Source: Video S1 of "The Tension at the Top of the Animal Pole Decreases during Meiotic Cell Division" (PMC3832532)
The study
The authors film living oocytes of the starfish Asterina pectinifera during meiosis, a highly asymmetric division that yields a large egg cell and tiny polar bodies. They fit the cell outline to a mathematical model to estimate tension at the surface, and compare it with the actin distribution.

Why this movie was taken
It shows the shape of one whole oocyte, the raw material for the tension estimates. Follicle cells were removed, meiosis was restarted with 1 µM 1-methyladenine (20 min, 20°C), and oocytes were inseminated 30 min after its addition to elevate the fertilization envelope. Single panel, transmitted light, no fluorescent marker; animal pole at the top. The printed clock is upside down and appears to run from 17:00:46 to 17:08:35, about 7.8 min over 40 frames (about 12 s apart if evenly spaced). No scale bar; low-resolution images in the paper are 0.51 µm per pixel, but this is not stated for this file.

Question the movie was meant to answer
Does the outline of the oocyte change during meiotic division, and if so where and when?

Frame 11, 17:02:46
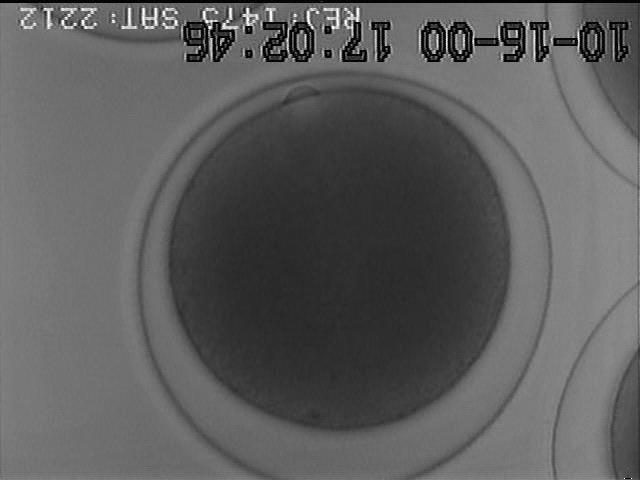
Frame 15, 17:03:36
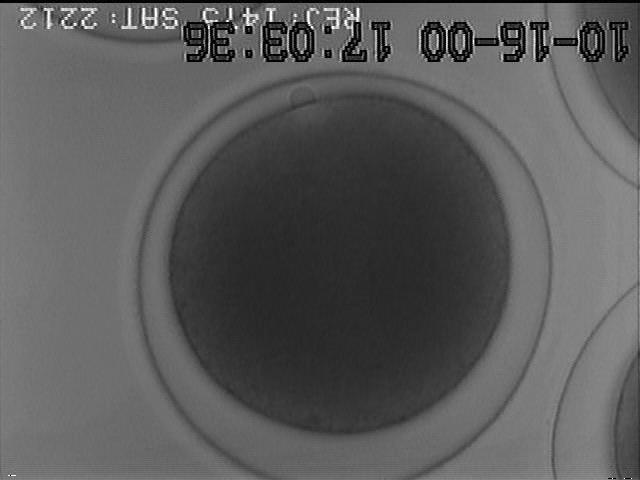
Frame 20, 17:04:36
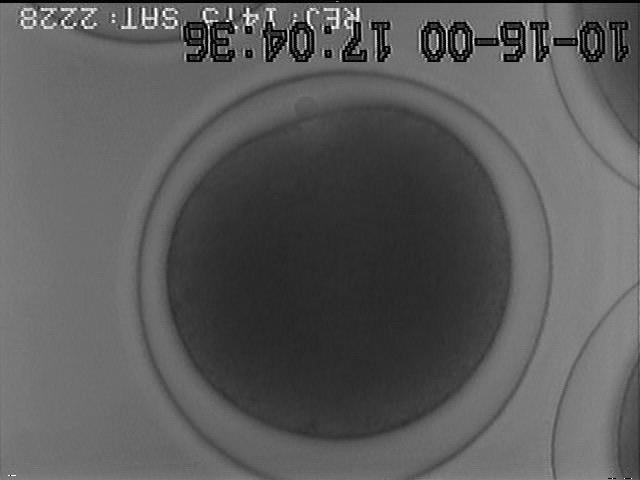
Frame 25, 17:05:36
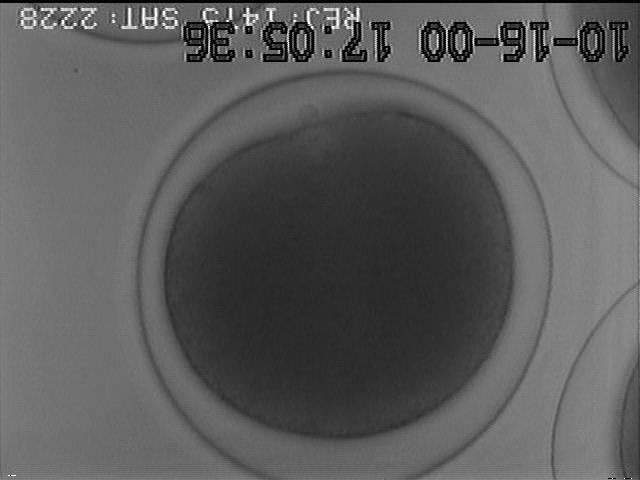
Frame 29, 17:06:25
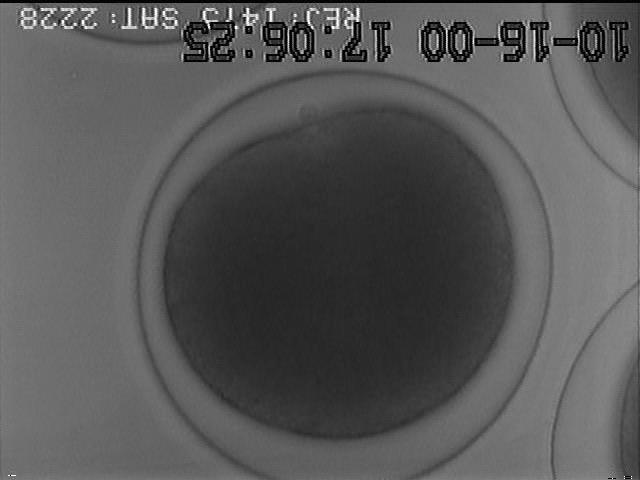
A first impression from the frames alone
Broad animal-side flattening peaks about two minutes after the polar body neck has narrowed. Seen: the neck is already narrowed by 17:03:36 (frame 15), while the broad flattening grows afterwards and is greatest at about 17:05:45-17:06:05 (frames 26-27), then reverses. Established: in other starfish oocytes a Rho-driven contraction wave travels from vegetal to animal pole and arrives around polar body formation. Inference: the largest animal deformation comes too late to drive extrusion here. It could be the end of the wave, a separate contraction of the animal cap, or spread or disassembly of ring actomyosin. A late contraction could help seal the neck or reset the cortex for meiosis II.

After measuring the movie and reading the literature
Egg top flattens most after polar body narrows
In one filmed starfish egg making a polar body, the top of the egg flattened most about two minutes after the small cell's neck had visibly narrowed and then mostly sprang back, as a second egg in the source paper already shows.

When a starfish oocyte makes a polar body, a bulge forms at the animal pole and is pinched while the large cell changes shape. In this one oocyte (1 of 1) the animal side is flattest after most visible narrowing of the neck. Two limits come first. Neck closure cannot be seen, because the base blurs after frame 17. And cause cannot be tested: there is no marker, inhibitor, other view or second movie.

What is seen: the bulge starts at 50-60 s. Its hand-measured base goes from about 37 px at 100 s to 26 px at frame 15 and 20 px at frame 17. The diameter ratio is 0.96 at frame 15, 0.899 at frames 26-27, and 0.968 at the end. Nine of nine combinations of mask and smoothing place the lowest cap curvature at frame 27. Envelope and neighbour move less than 3 px. Against a clean reading: one of three thresholds peaks at frame 31; flattening already begins during narrowing; the vegetal edge moves out about 9 px and its curvature drops from 1.07 to 0.95; the right animal edge blurs and the dip is lopsided; recovery is incomplete. Thus the peak, not the start, is late, and sealing may still coincide with it.

The source paper already has this event. It describes a second collapse 4 min after bulge onset. Fig. 3 shows a bead-like polar body at 2 min and the flattest cell at 4 min; Fig. 4 plots an animal tension peak at 4 min. The movie's 4-4.5 min agrees. The lag behind the neck is visible there but not stated, and the text puts constriction during the recovery.

For mechanism, published Patiria oocytes show a Rho- and myosin-driven flattening band that reaches the animal pole at polar body formation, while protrusion does not depend on it. Deformation lasts minutes after the wave, and wave pressure is too small to extrude the polar body. Those papers, not this movie, support the claim that the deformation does not drive protrusion. My own test for a travelling band went against a wave crossing during the movie: no vegetal-to-animal order, although spiked bands of 2 px and 4 px at published-like speed were recovered; a 1 px band was missed, and a slow track at the search limit beat a weak null but was not accepted. The wave could have crossed before recording. I therefore hold wave-tail at about 0.5 and a separate cap contraction at about 0.25. Sealing or resetting roles are untested. Joint neck and curvature imaging with Rho kinase inhibition after closure would decide.

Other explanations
1. Separate stationary animal-cap contraction, not the wave's tail: fits the stationary dip and failed band test; no molecular evidence; about 0.25. The source's own account (actin first vegetal, then animal) fits this or the wave. 2. Spread or disassembly of ring actomyosin: onset overlaps neck narrowing, so open; no direct evidence; about 0.1. 3. Tilt or refocus as the main cause: animal-right blur and lopsided dip favour some contribution; against, vegetal and left animal edges stay sharp to the peak, envelope is fixed, and the same collapse is seen in focus in Fig. 3; about 0.08. 4. Volume change: projected area falls only 2.4% from frame 5 to 18 and is partly regained (-1.5% at frame 27), not timed with the flattening; about 0.02. Remainder unknown.

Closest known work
Nearest: PMC3832532 (the source, opened in full): same event, same movie, plotted. Left as new: only the explicit lag behind measured neck narrowing in 1 oocyte, without closure. PMC5636809 (opened, passages): Patiria; Rho/ROK/myosin flattening wave reaches the animal pole coinciding with polar body formation; protrusion independent of it, pinching off needs the same molecules; no neck timing in passages read. PMC6264906 (opened, passages): wave shape and flows, deformation persists minutes after the wave, 24 oocytes at maximal change after the wave, wave pressure too small for extrusion; no neck timing in passages read. PMC9206115 (opened, passages): Rho waves coincident with polar body emission in Ect2-loaded oocytes, subsiding between meiosis I and II; no outline timing. Hamaguchi & Hiramoto 1978 and Hamaguchi 2007: not opened, known only as citations.

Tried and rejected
Travelling band: searched by curvature order and by track, with spiked positive controls; none accepted, sensitivity about 2 px. Slow shoulder track at the search limit: not accepted as a wave. Neck closure time: not measurable after frame 17. Neighbouring oocytes as second sample: cut off. Drift and repeated frames: rejected. Defocus: rejected as sole cause, not as a contributor.

